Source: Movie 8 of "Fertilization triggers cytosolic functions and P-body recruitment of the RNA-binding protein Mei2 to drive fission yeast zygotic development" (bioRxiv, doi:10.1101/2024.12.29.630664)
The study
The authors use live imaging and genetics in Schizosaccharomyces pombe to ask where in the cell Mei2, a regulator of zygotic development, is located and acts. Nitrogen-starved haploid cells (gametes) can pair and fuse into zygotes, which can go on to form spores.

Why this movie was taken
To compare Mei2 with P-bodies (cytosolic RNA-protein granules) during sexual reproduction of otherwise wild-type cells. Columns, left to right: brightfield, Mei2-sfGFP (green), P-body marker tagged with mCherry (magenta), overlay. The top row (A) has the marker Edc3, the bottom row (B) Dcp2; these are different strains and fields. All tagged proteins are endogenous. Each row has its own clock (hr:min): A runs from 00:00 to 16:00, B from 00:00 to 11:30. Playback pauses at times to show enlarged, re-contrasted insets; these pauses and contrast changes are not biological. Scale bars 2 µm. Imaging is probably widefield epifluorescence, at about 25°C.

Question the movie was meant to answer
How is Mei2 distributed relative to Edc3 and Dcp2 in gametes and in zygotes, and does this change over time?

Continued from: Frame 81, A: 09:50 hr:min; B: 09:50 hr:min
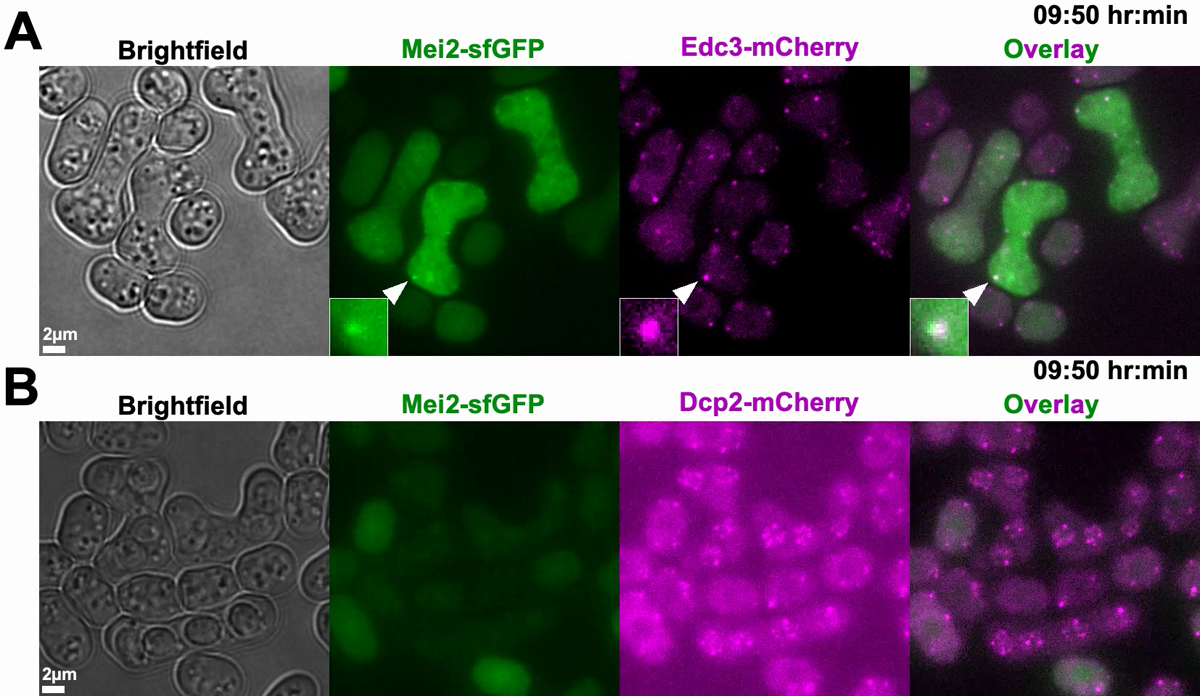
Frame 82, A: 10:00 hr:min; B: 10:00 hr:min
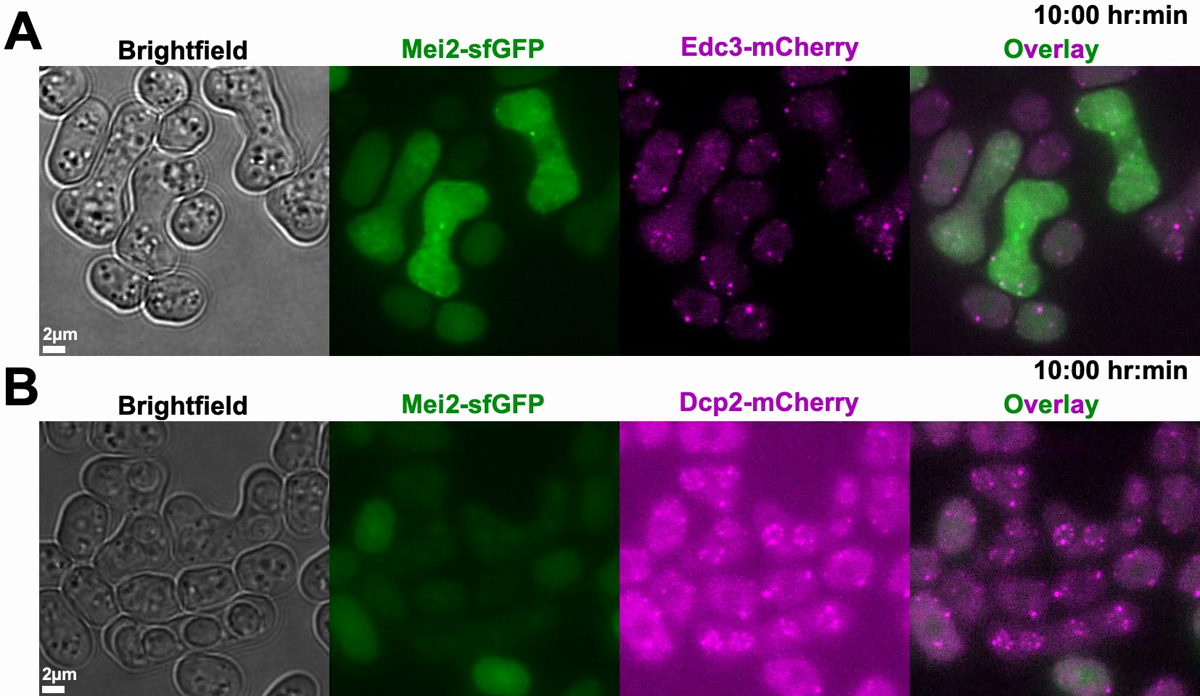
Over these ten minutes the third pair's zygote in row A shows how mobile its granules are. The single shared granule arrowed at 09:50 is no longer at that site. Several separate Edc3 foci now lie along the edge of the same half, and at least two also contain Mei2. They could be fragments of that granule, but other granules moving into focus is at least as likely at this frame spacing. A Mei2 focus is visible again near the neck without a clear Edc3 counterpart, so Edc3-sharing and Edc3-poor Mei2 foci coexist in one zygote; the latter is probably the nuclear dot. Mei2 remains mostly diffuse in the second and third zygotes, while the first still has it brighter in a broad region of each half, probably its two nuclei.

In row B, the sporulating zygotes keep their Mei2 low, and their Dcp2 groups do not visibly regain it. One group again looks like a ring of granules around a dimmer centre, so the ring arrangement persists as spores form.

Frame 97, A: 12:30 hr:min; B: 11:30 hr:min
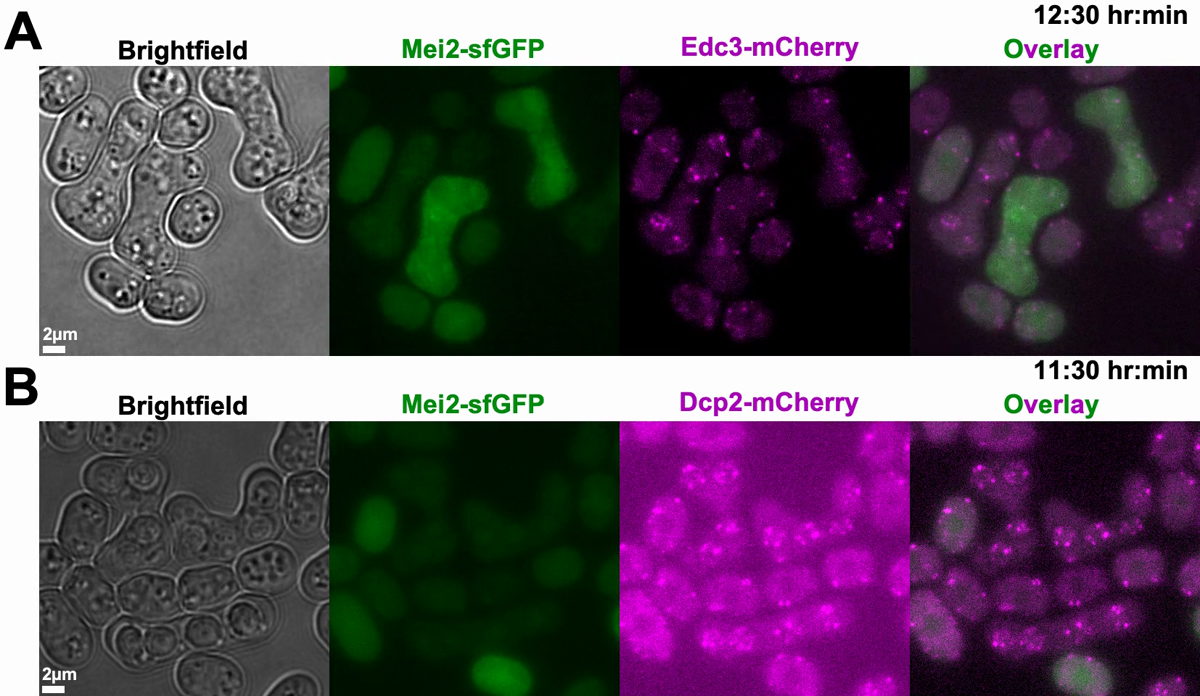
In row A, the first zygote now enters the late-meiotic program that row B's zygotes showed. Its Mei2, lately concentrated in two regions, falls by more than half between 10:00 and 10:50 while its unmated neighbours hold steady, again favouring regulated degradation. Its Edc3 then gathers into groups in both halves, partly ring-like by 12:30, supporting my guess that Edc3 reorganises as Dcp2 does, probably around the meiotic products.

The second zygote follows. From about 11:40 its Mei2 concentrates in one rounded region per half, like row B's lagging zygote before its loss; these are probably two nuclei after meiosis I. By 12:30 the regions have faded and its overall signal is lower. The third zygote keeps diffuse Mei2 and Mei2-containing Edc3 granules at its edge. Its Edc3-poor dot, clear at 10:50, is lost from view and seen again near the neck at 11:50 and 12:20, so it persists and moves, as a nuclear dot in meiotic prophase would. The stages thus match fusion order, suggesting a timer set by fusion.

Row B stops at 11:30 with Mei2 still low and Dcp2 clustered; rounded spore-like outlines are now visible in the younger zygote that lacked them.

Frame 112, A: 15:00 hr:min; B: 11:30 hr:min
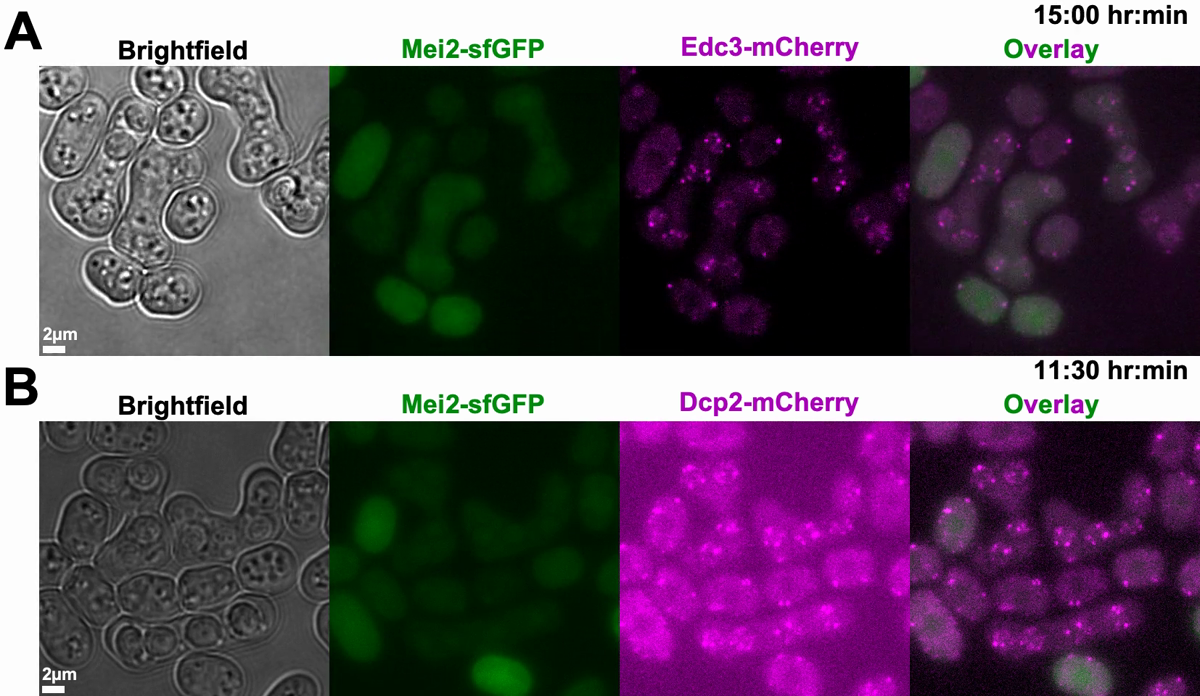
All three row A zygotes have now entered the late-meiotic program, in the order they fused. The second loses most remaining diffuse Mei2 between about 12:20 and 12:50, then gathers Edc3 into about four groups by 15:00. The third, having declined slowly since fusion, dims sharply from about 14:10 to 15:00, while unmated neighbours remain bright. Loss follows visible neck formation by roughly 4 to 6 hours, so any fusion timer is loose.

Before its loss, the third zygote has one broad Mei2-rich region near the neck at about 13:00, which gives way by 13:30 to one region in each half, brighter in one, where a distinct Edc3-poor focus shows at 13:40 to 13:50. This looks like one nucleus dividing in two at meiosis I, taking its Mei2 along, though no nuclear marker confirms it. Its Edc3 is largely diffuse from 12:50 to 13:50, then forms granules again, grouped in both halves by 15:00. P-bodies may thus partly dissolve and reassemble around the meiotic products, although focus may contribute.

The first zygote and the edge cell now contain rounded, spore-like bodies, strengthening the edge cell's identification as a zygote. Row B remains paused.

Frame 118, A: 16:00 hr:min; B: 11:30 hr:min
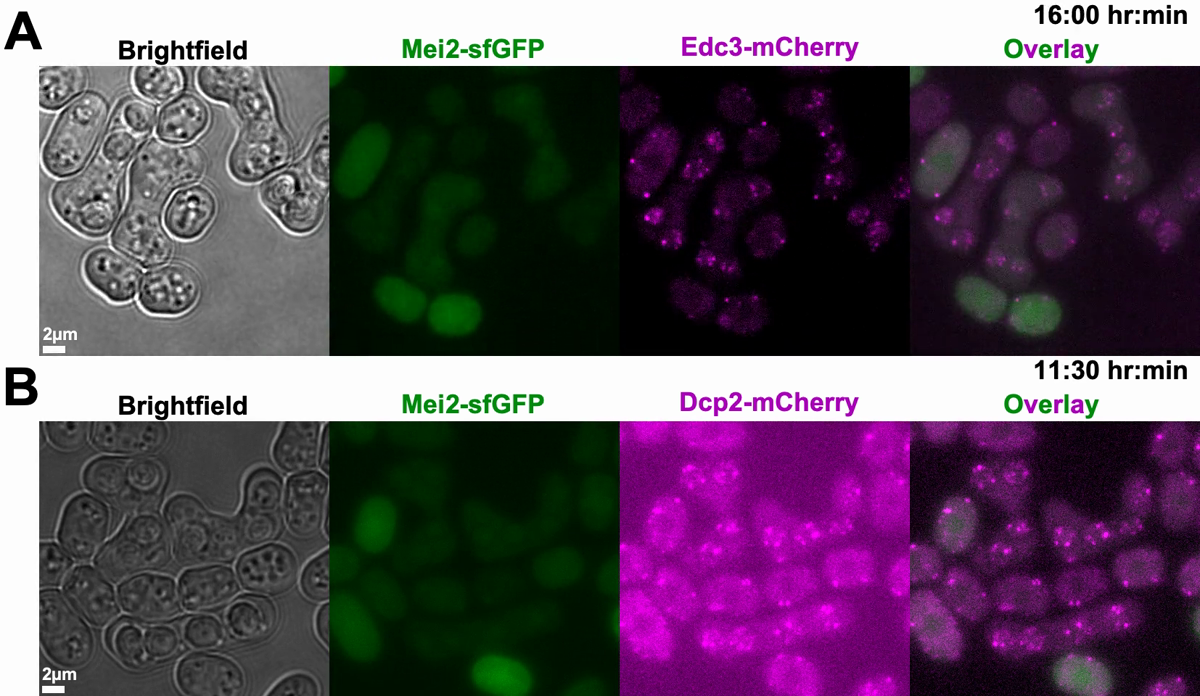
Row A's last zygote completes its Mei2 loss. The third zygote's remaining diffuse Mei2 fades slightly further over this hour while the unmated gametes below it stay bright or brighten, again favouring degradation over bleaching. Its Edc3 granules sort into about four groups, two per half by 16:00, matching the other zygotes and probably one per meiotic product. It shows no clear spore outlines yet, as expected for the latest to fuse. The first zygote and the edge cell keep compact Edc3 groups and spore-like bodies, and Mei2 does not return to any of these granules.

Unmated gametes keep diffuse Mei2 alongside shifting peripheral Edc3 foci that do not visibly concentrate it. Across the movie, Mei2 is mostly diffuse in gametes; around mating it forms a bright marker-poor dot and weaker foci shared with Edc3 or Dcp2, and late in zygotes it disappears while P-body markers persist. The dot's one-per-gamete start, its merging and its shuttling make it probably the nuclear Mei2 dot, though no nuclear marker confirms this here. Row B remains paused.

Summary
Starvation induces Mei2 in gametes, where in other work Pat1 restrains it until fusion switches on Mei3. Here gametes differ widely in Mei2 and keep it mostly diffuse, although P-body granules are already present (A and B 00:00). Some courting gametes carry one central Mei2 dot (B 00:00 to 01:00, A 05:00). Pairs then form continuous necks, by about 02:30 for two pairs in B, and by about 06:10, 07:30 and 09:10 in A. The partners' dots converge, and each zygote shows mainly one shifting dot, poor in Edc3 and Dcp2 (B 02:40 to 04:20, A 06:10 to 08:50), besides weaker foci at P-body granules.

In zygotes diffuse Mei2 declines slowly, and in several it gathers in one rounded region per half (B 01:40 and 06:00, A 12:10). About 3 to 6 hours after the neck forms it then collapses: between 05:30 and 06:40 in B, and around 10:00 to 10:50, 12:20 to 12:50 and 14:10 to 15:00 in A. Edc3 and Dcp2 gather into rings and clusters, often about four per zygote, probably around the meiotic products. Rounded, spore-like bodies follow in several zygotes. The third A zygote lacks clear ones at 16:00.

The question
The movie answers this largely. In unpaired gametes Mei2 is mostly diffuse and not clearly concentrated at Edc3 or Dcp2 granules. In zygotes a minor fraction joins them, clearest in arrowed granules (A 06:40, 09:10, 09:50; B 04:20): Mei2 at B's Dcp2 granules is only some 5 to 8 percent above nearby cytoplasm around 01:00 to 02:30, against about zero in the bright unmated cell from 01:30. Overlap in B begins as tips meet, and the moment of fusion is not visible, so sharing before fusion is not established. The brightest Mei2 foci are a separate population poor in either marker, probably the nuclear Mei2 dot. Late zygotes lose Mei2 while the granules persist (B 07:20, A 16:00). A nuclear marker and a co-imaged fusion marker in this strain would settle location and onset.

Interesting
First, zygotes lose Mei2 within about half an hour to an hour while unmated neighbours stay bright, just after it has gathered in what look like two nuclei. Regulated degradation around the second meiotic division is likely, and I am fairly confident that bleaching is not the main cause; a companion movie with a nuclear marker shows Mei2 falling as four nuclei form. Proteasome or anaphase-promoting complex mutants, with a spindle marker, would test the mechanism.

Second, the marker-poor dot starts as one per gamete, converges with its partner's dot and then shuttles through the zygote. This fits Mei2 at the *sme2* loci, which pair as the horsetail nucleus sweeps between the poles (PMC6789587). Confidence is fairly high, although ten-minute sampling cannot trace single swings. Faster imaging with a nuclear marker and *sme2* deletion, which should abolish the dot but perhaps not the P-body foci, would test it.

Third, Edc3 and Dcp2 granules regroup into rings and about four clusters. Spores may inherit P-body components and the mRNAs they hold. The regrouping is clear, but enclosure is only moderately likely. A forespore membrane marker such as Psy1, a nuclear marker and z-stacks would test it, as would following the granules through germination.

